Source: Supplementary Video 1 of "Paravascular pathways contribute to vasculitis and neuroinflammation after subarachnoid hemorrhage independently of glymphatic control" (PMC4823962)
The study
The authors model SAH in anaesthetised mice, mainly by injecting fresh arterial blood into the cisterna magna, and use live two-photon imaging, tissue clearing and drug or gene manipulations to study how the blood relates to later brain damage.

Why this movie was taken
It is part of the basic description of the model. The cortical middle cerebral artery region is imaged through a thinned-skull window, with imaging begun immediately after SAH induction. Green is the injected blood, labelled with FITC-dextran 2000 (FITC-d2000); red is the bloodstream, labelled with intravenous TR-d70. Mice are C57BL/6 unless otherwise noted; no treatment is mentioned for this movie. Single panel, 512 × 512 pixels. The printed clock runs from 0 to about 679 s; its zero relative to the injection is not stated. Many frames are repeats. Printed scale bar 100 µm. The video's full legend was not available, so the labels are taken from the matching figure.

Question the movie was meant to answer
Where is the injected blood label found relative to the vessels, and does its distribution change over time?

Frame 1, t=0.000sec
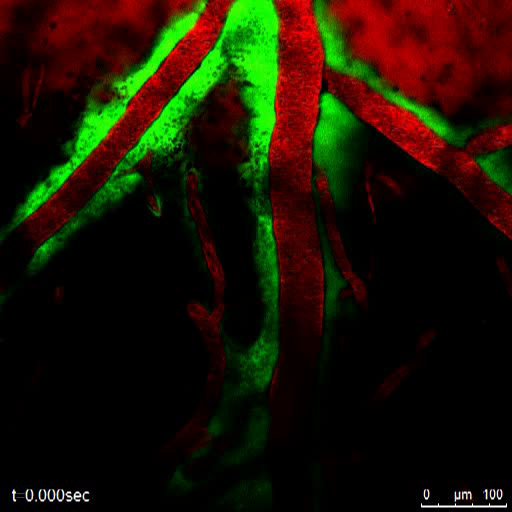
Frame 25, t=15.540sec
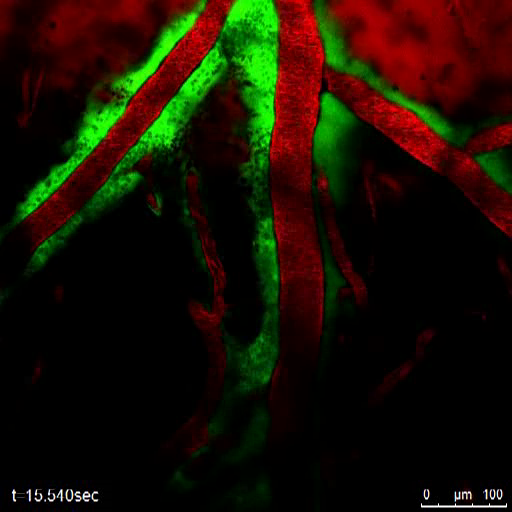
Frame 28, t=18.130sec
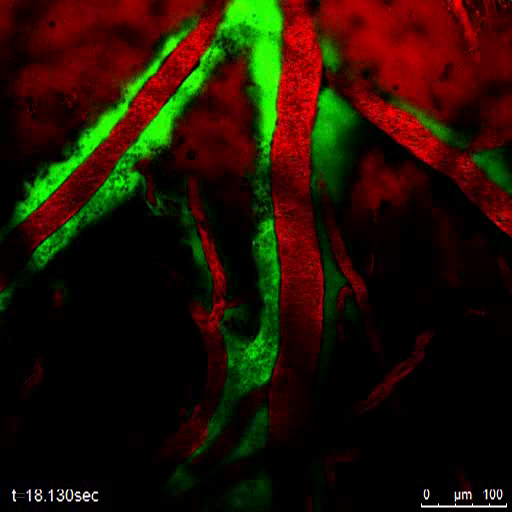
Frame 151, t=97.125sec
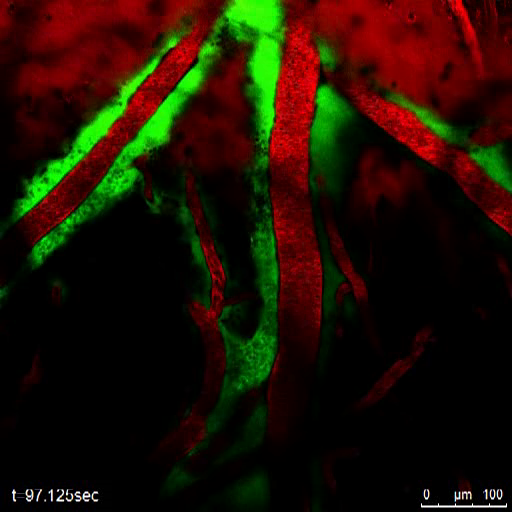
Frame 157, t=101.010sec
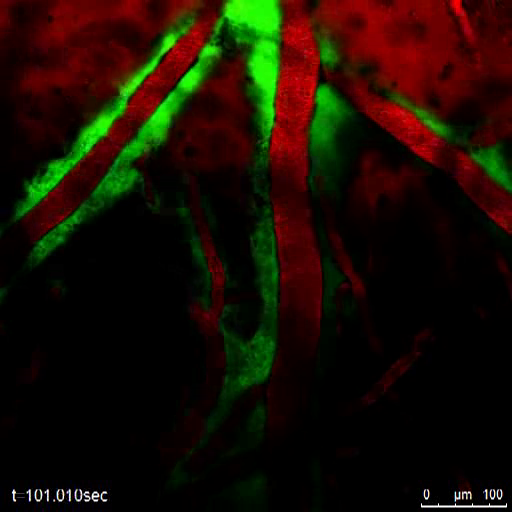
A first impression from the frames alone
The perivascular red-cell column slows about tenfold and locks at two fixed places within 11 minutes. Seen: cell-sized unlabelled holes in the FITC-d2000 cuffs first drift away from the fork at about 7 µm/s (left branch) and nearly 3 µm/s (trunk), then fall to 0.5 µm/s or less in the trunk cuff (speeds from the notes). The clusters at the fork apex and mid-trunk bend keep their positions across several depth shifts, so drift alone does not explain them. Known: blood and fibrin are reported to obstruct perivascular spaces after SAH, but usually at later fixed time points. Inference: this may be the onset of obstruction in progress, by cell packing (jamming), early fibrin, or loss of the injection pressure that drives the flow. The locked clusters sit at an apex and a bend, where stagnation would be expected.

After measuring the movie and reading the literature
Blood around brain arteries slows, partly clogs
In one mouse, blood leaking along the outside of brain-surface arteries slowed at different times on two branches, and a cluster of cells at one bend came to rest after about five minutes of filming, while cells further along kept creeping until the end.

What cannot be tested comes first. This is one movie of one mouse, with no control injection, pressure trace, fibrin label or volume imaging, so the cause of any slowing is inferred. The slowing itself repeats in 0 of 2 other movies; a still end state appears in 1 of 2.

After blood is injected into the cisterna magna it runs along the outside of the pial arteries. Green fills the plasma, and dark cell-sized holes, presumably mainly red cells, show the motion. The first reader proposed that this column slows about tenfold and locks at two places. Part of that is real.

On the left branch, holes in the lower cuff move away from the fork at 4.25 µm/s at 19-58 s, 2.0 at 123-155 s and about 1 at 155-220 s, above a frame-shuffled null. Only the last part lies between depth jumps. After 220 s the texture fades and a full stop is not shown; a few upper-cuff streaks pass until about 250 s.

The trunk behaves differently. Its left cuff carries holes at 3.0 µm/s early and still at 1.75-2.5 to 339 s. The fall to 0.25-0.5 follows depth and brightness changes at 345-440 s, so its size is uncertain.

One of the two claimed sites locks on film. At the mid-trunk bend, arriving holes decelerate and park at about 300-315 s, before that depth change, and later stay put. The fork-apex cluster was already still in the first minute. Downstream, holes creep at about 0.5 µm/s to the end, with a reversal near 545 s.

The two cuffs slowing out of step argues against falling injection pressure as sole cause, though the paper's pressure does fall by 30 min. Lumens were steady until 336 s, so narrowing does not explain the left slowing. Local stagnation by aggregation, clotting or packing fits best, in line with unheparinised blood, fibrinogen at 1 h and tPA rescue. Continued flow below the bend means no complete plug.

The paper already states that cells form perivascular clots at 2-3 min, citing Fig 3a and another video, where holes are immobile from the first frame. What was not found in the parts examined is the time course: slowing, its different timing in two cuffs, and arrest at one bend. The searches covered open papers only. This is best treated as a look at the onset of an already claimed obstruction, with modest added interest.

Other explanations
1. Decay of injection pressure (about 25% as main cause; may contribute). For: Fig 1c shows ICP about 18-20 mm Hg at 0 min and about 7-8 at 30 min in windowed mice; the early left slowing is smooth. Against: the two cuffs slow out of step; in healthy mice PMC7979157 reports periarterial flow not decaying with injection pressure. Branches could still differ in resistance, and pressure was not recorded here.

2. Plane change, focus, fading texture or saturation creating an apparent stop (about 15% overall, about 50% for the size of the trunk drop). For: the trunk drop coincides with 345-440 s plane changes; the left texture fades; the first half of the left slowing spans steps at 98-121 s. Against: left slowing from 2.0 to about 1 and the bend arrest occur within 121-339 s. Slow z-creep cannot be excluded.

3. Arteriolar constriction reducing pulsation-driven flow (about 5% for early slowing, plausible later). For: lumens shrink late (trunk y120 37 to 24 µm, 440-666 s), though depth change contributes. Against: lumens steady during the left slowing. Cardiac pulsation is not resolved at 1.295 s.

4. Compression freezing: unlikely. The pool moves while the bend is still in the same frames.

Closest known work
Nearest: PMC4823962 (opened, source). Same model; reports perivascular clots at 2-3 min and tPA rescue. Left as new: speeds over time, two cuffs slowing out of step, and one cluster seen coming to rest.

PMC8395146 (passages opened): blood along pial perivascular spaces after mouse SAH, with spasm at 3 h by two-photon. Differs: later fixed time, no perivascular cell motion in the passages read.

PMC7979157 (passages opened): particle tracking of pial periarterial flow, not decaying after injection; some particles stick to walls. Differs: healthy mice, inert particles, no blood.

PMC6242982 (abstract only): pulsation-driven perivascular flow. Differs: no hemorrhage.

PMC13628641 (passages opened): review naming physical obstruction of perivascular spaces by blood products. Differs: no live onset in the passages read.

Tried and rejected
Plain texture correlation in the cuffs was dominated by fixed edges and brightness steps, so not used for speed. The shear fit without removing static structure mostly returned zero. Removing the window mean biases against still cells, so stillness was judged from texture memory and net displacement instead. A first left-branch null test gave invalid speeds of 5.25 µm/s from a missing-value bug; replaced in a check. Saturated cuffs gave low or unreliable fits (for example 4.75 µm/s, r 0.08, upper left cuff at 187-220 s). Rejected: whole column locks (pool keeps moving); apex slows and locks (already still by 20-58 s); left cuff fully stopped (texture fades instead); ~7 µm/s and a clean tenfold slowing in one plane.

